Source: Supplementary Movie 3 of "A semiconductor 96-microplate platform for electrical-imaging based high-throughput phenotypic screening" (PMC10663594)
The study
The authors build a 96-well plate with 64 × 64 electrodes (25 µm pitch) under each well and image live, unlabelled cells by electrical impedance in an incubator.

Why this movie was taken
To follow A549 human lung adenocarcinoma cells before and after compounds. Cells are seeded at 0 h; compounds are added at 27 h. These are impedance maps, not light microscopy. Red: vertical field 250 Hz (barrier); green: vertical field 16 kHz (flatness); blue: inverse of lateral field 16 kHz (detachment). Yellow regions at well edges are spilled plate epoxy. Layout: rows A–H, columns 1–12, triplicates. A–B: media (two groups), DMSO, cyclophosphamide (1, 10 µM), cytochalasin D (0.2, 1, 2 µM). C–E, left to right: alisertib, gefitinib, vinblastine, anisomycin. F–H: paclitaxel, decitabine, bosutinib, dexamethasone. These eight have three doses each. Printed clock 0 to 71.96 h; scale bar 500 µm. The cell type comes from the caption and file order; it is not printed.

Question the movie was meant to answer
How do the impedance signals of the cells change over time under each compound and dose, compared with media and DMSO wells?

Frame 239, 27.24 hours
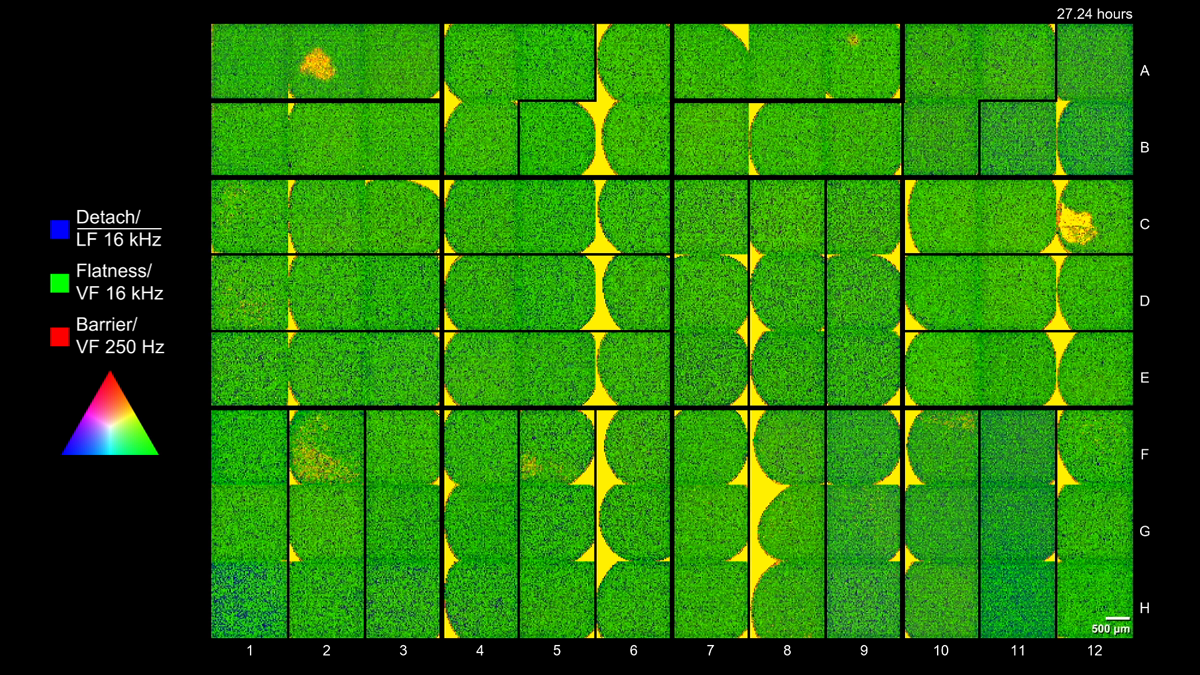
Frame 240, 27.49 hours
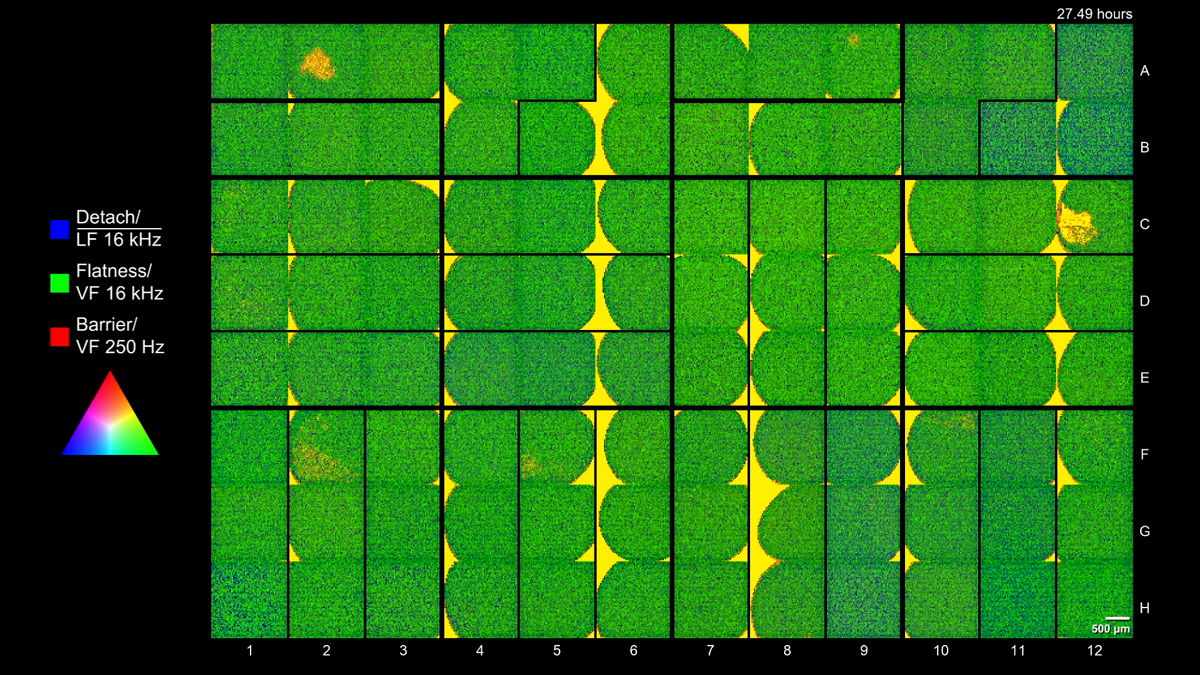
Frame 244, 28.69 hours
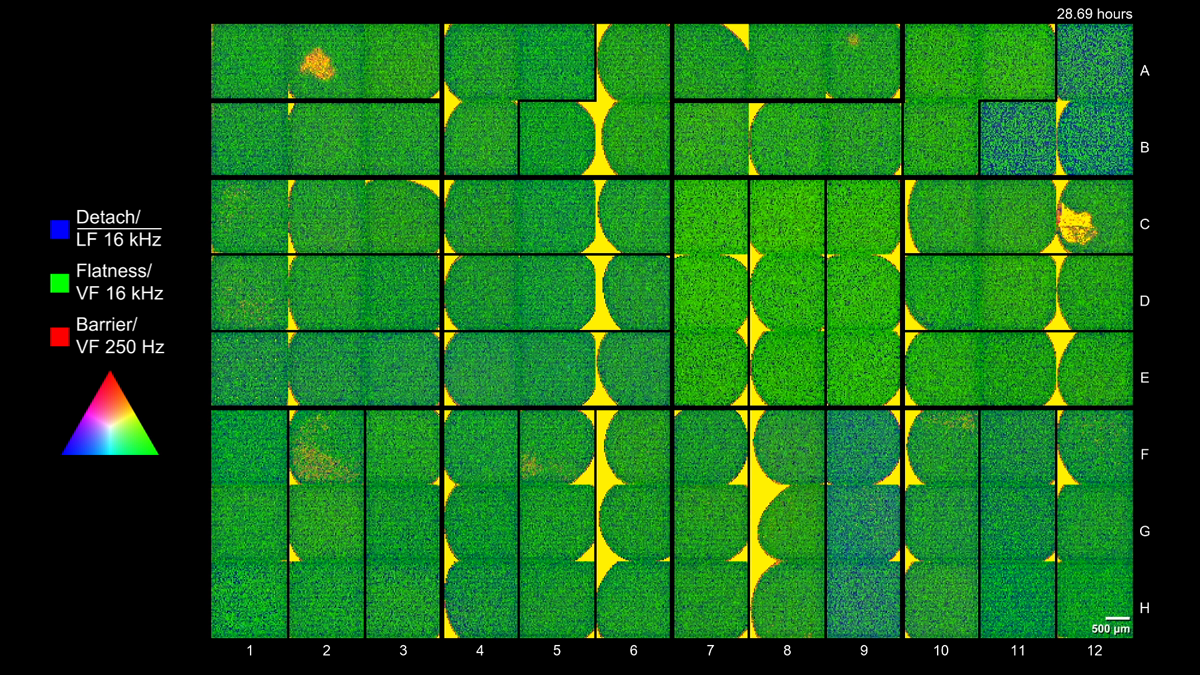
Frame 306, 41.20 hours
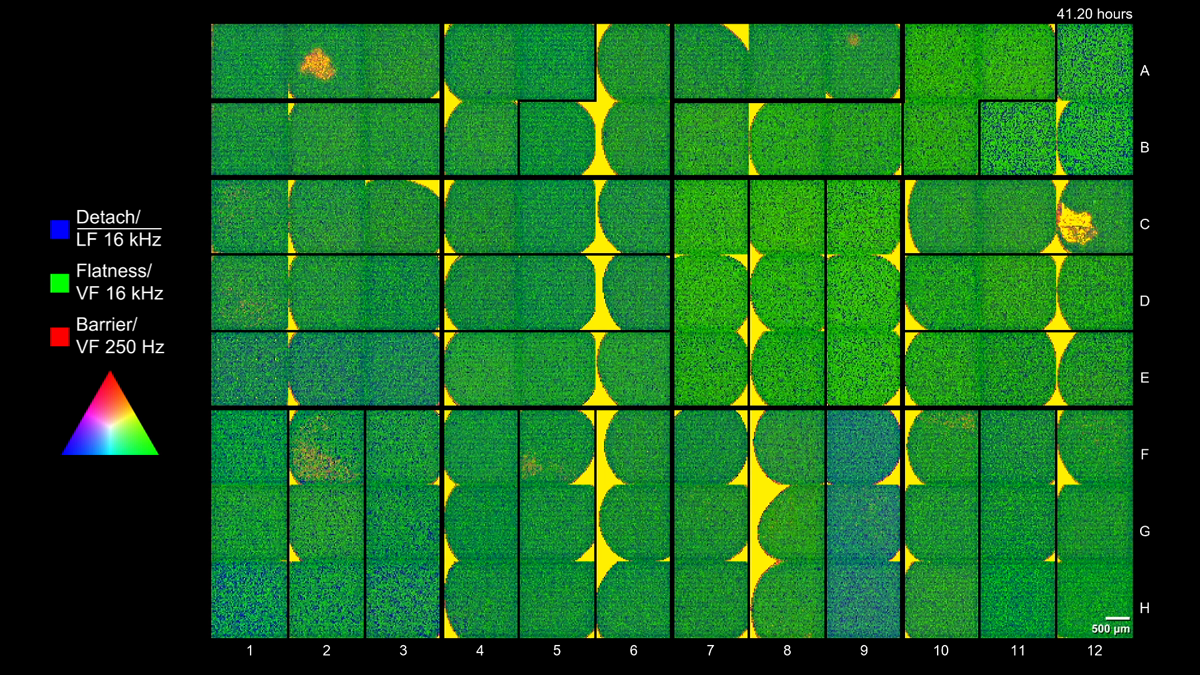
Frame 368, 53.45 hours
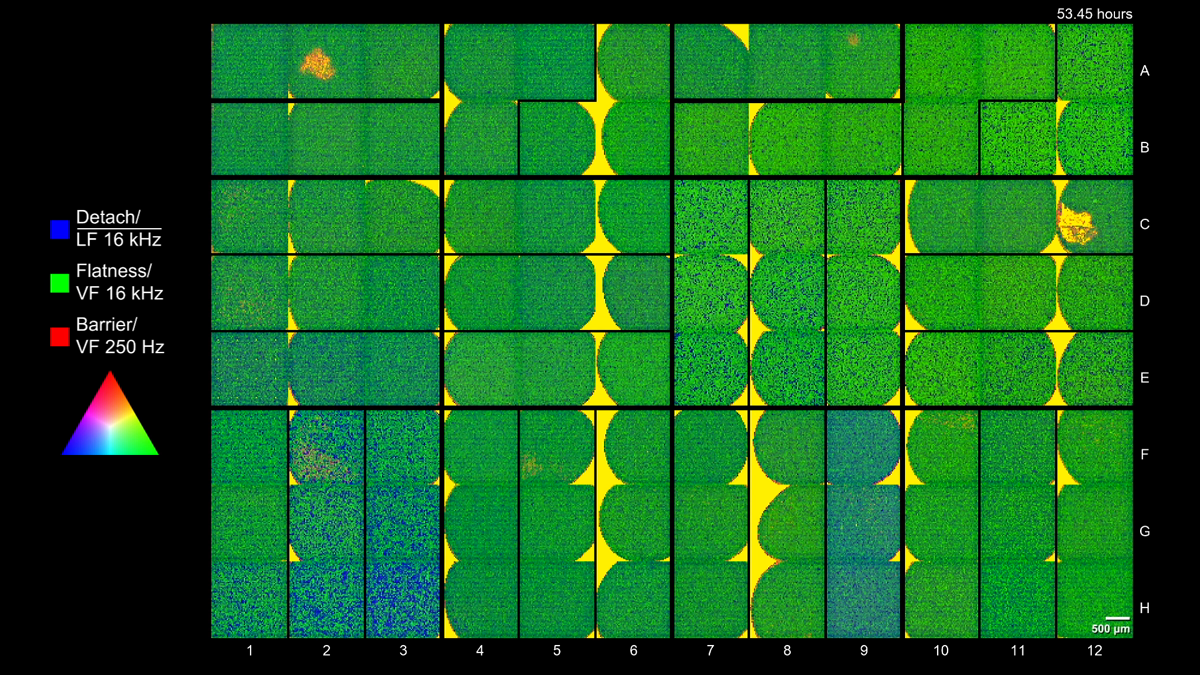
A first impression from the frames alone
Cytochalasin D acts in opposite directions by dose, then all doses end flatter than media. Seen: 2 µM wells fall below their start within 30 minutes and become a coarse mosaic. The 1 µM wells pass controls in flatness by 28.69 h. The 0.2 µM wells look near control early and become flatter late. The 2 µM wells regain contact after about 35 h and overshoot media but keep a coarse texture. Known: the drug caps actin barbed ends. Inference: partial capping may relax the cortex so cells lie flatter, while full capping collapses margins. Late recovery could reflect drug loss, more actin synthesis, or failed cytokinesis giving large cells.

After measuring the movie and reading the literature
High cytochalasin opens gaps; covered cells later flatten
The strongest dose of an actin-blocking drug lowers the average signal from lung cancer cells in 3 of 3 wells because cells pull in and uncover electrodes, and within about five hours the electrodes still covered read higher than untreated ones, as the authors' own supplementary plot already shows.

Cytochalasin D blocks actin filament growth (established knowledge). In this plate the first reader saw 2 µM wells lose signal within half an hour, 1 µM wells gain it, 0.2 µM wells gain it late, and all end above media. The pixels confirm the early split: at 28.69 h, 3 of 3 wells at 2 µM lie below and 3 of 3 at 1 µM above all 8 control wells. Neighbours A11 and A12 go opposite ways, so position is not the cause. The late claim is weaker. All 9 drug wells end above DMSO, but untreated A9 drifts up to 159, level with two of the 1 µM wells, so only 7 of 9 clear every control.

The tests that limit my reading come first. If 2 µM cells were flatter from the start, covered electrodes should beat controls early. They do not in these display levels: at 28.69 h the equal-area test gives 0 of 3, and 1 of 3 at 30.7 h. A brief real drop remains possible. From about 32 h, 3 of 3 wells exceed all controls by the equal-area test and by the 100 mask. The authors' masked medians show the rise sooner, with 2 µM highest.

So the early fall in the 2 µM average is mainly loss of coverage, about 79% to 57%, returning to about 90%; Fig. S9 shows 60% and 88%. That supports the reader's collapsed margins and rejects a lasting opposite effect on flatness. Whether higher signal means flatter cells is untested: Fig. 2 itself says each channel is a blend.

The recovery has one detail of interest. The 2 µM pattern barely moves (correlation 0.80-0.81 in 3 of 3, controls 0.32-0.41), and wells of similar contrast under vinblastine do not behave so. Gap sites refill where they opened, 45-47% still open at 41 h and 8-11% near the end. Control wells show some regression to the mean, but much less lasting deficit. Drug loss, new actin and failed cytokinesis cannot be separated.

The split appears in 0 of 2 other movies: MDCK and MDA-MB-231 fall at both 1 and 2 µM (Figs. S8 and S10). The result is for A549 on one plate.

The source plots it in Supplementary Fig. 9 without discussing A549. Earlier work saw an immediate impedance fall with 3 µM in endothelial cells and recovery on washout. Only same-site refilling is left as possibly new, so I score it low.

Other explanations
1. First reader's version: 2 µM cells become less flat, 1 µM flatter. For: first 30 min to about 2 h, equal-area and low-threshold masked values are below or within controls, so a brief real drop is possible. Against: 3 of 3 wells above all controls from about 32 h; Fig. S9 highest at 2 µM. But at 0.5 h 1 µM is also low (masked 148-158 v 157-165), so even then the sign is shared. Likelihood as a lasting effect 0.08; as a brief drop 0.4. 
2. Plate position or handling. For: right-half drift, A9 at 159; low addition spike also in dexamethasone 0.2-1 µM and bosutinib wells. Against: neighbours A11 and A12 split by 28 levels at frame 244. Likelihood 0.03 for the early split; 0.35 for a sizeable share of the late 1 µM excess. 
3. Death and regrowth at 2 µM. Against: coverage returns with pattern preserved; RMS stays near -55%. No viability test. Likelihood 0.08. 
4. Why it recovers: drug loss, new actin, or failed cytokinesis. Low RMS argues against complete drug loss; control RMS also falls to about -47%, so that is weak late on. Cannot separate. 
5. Refilling as regression to the mean. Controls do show it: lowest-20% sites go from about -30 to -7 to -10 by frame 306. In 2 µM they stay at -43 to -47 then, and -18 to -19 at frame 451 v -2 to -4. So real lasting gaps, but part of the rise is regression. Likelihood as full cause 0.05.

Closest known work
Nearest: PMC10663594 (opened), the same data in Supplementary Fig. 9. Left as new: only the frozen pixel pattern and the refilling at the same sites, in 3 wells of one plate; their confluence and RMS traces largely imply it. PMC3675542 (opened): 3 µM cytochalasin D on endothelial cells, immediate fall in resistance and less fluctuation, recovery after washout. Differs: one dose, whole electrode, recovery on removing the drug. PMC7309086 (opened): cytochalasin B lowers HUVEC micromotion by dose; no sign split reported in the passages read. PMC4441361 (opened): 0.1 µM disrupts F-actin in A549 at 6 h, viability above 90%; no impedance. PMC12296178 (opened): non-toxic cytochalasin slows tumoroid migration. PMC8513687 (opened): CMOS profiling, no cytochalasin. Ten searches did not surface A549 refilling gaps in cytochalasin D; that is not proof of absence.

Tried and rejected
Early masked flatness rise at 2 µM from pixels alone: not established before about 32 h; my first report put it at about two hours, too strong. 'All doses end flatter than media' as 9 of 9: narrowed to 7 of 9 wells clear of every control. Plate position for the early split: rejected by A11 v A12, kept for late 1 µM. Saturation: none. Larger patches: no. High contrast faking the frozen pattern: rejected by vinblastine and paclitaxel wells. Regression to the mean as the whole refilling: rejected with a control-well test. Positive control: vinblastine shows its visible early rise and late gaps in the same measure. Other cell lines: split absent; MDA-MB-231 coverage differed at the start and A12 is a poor well.

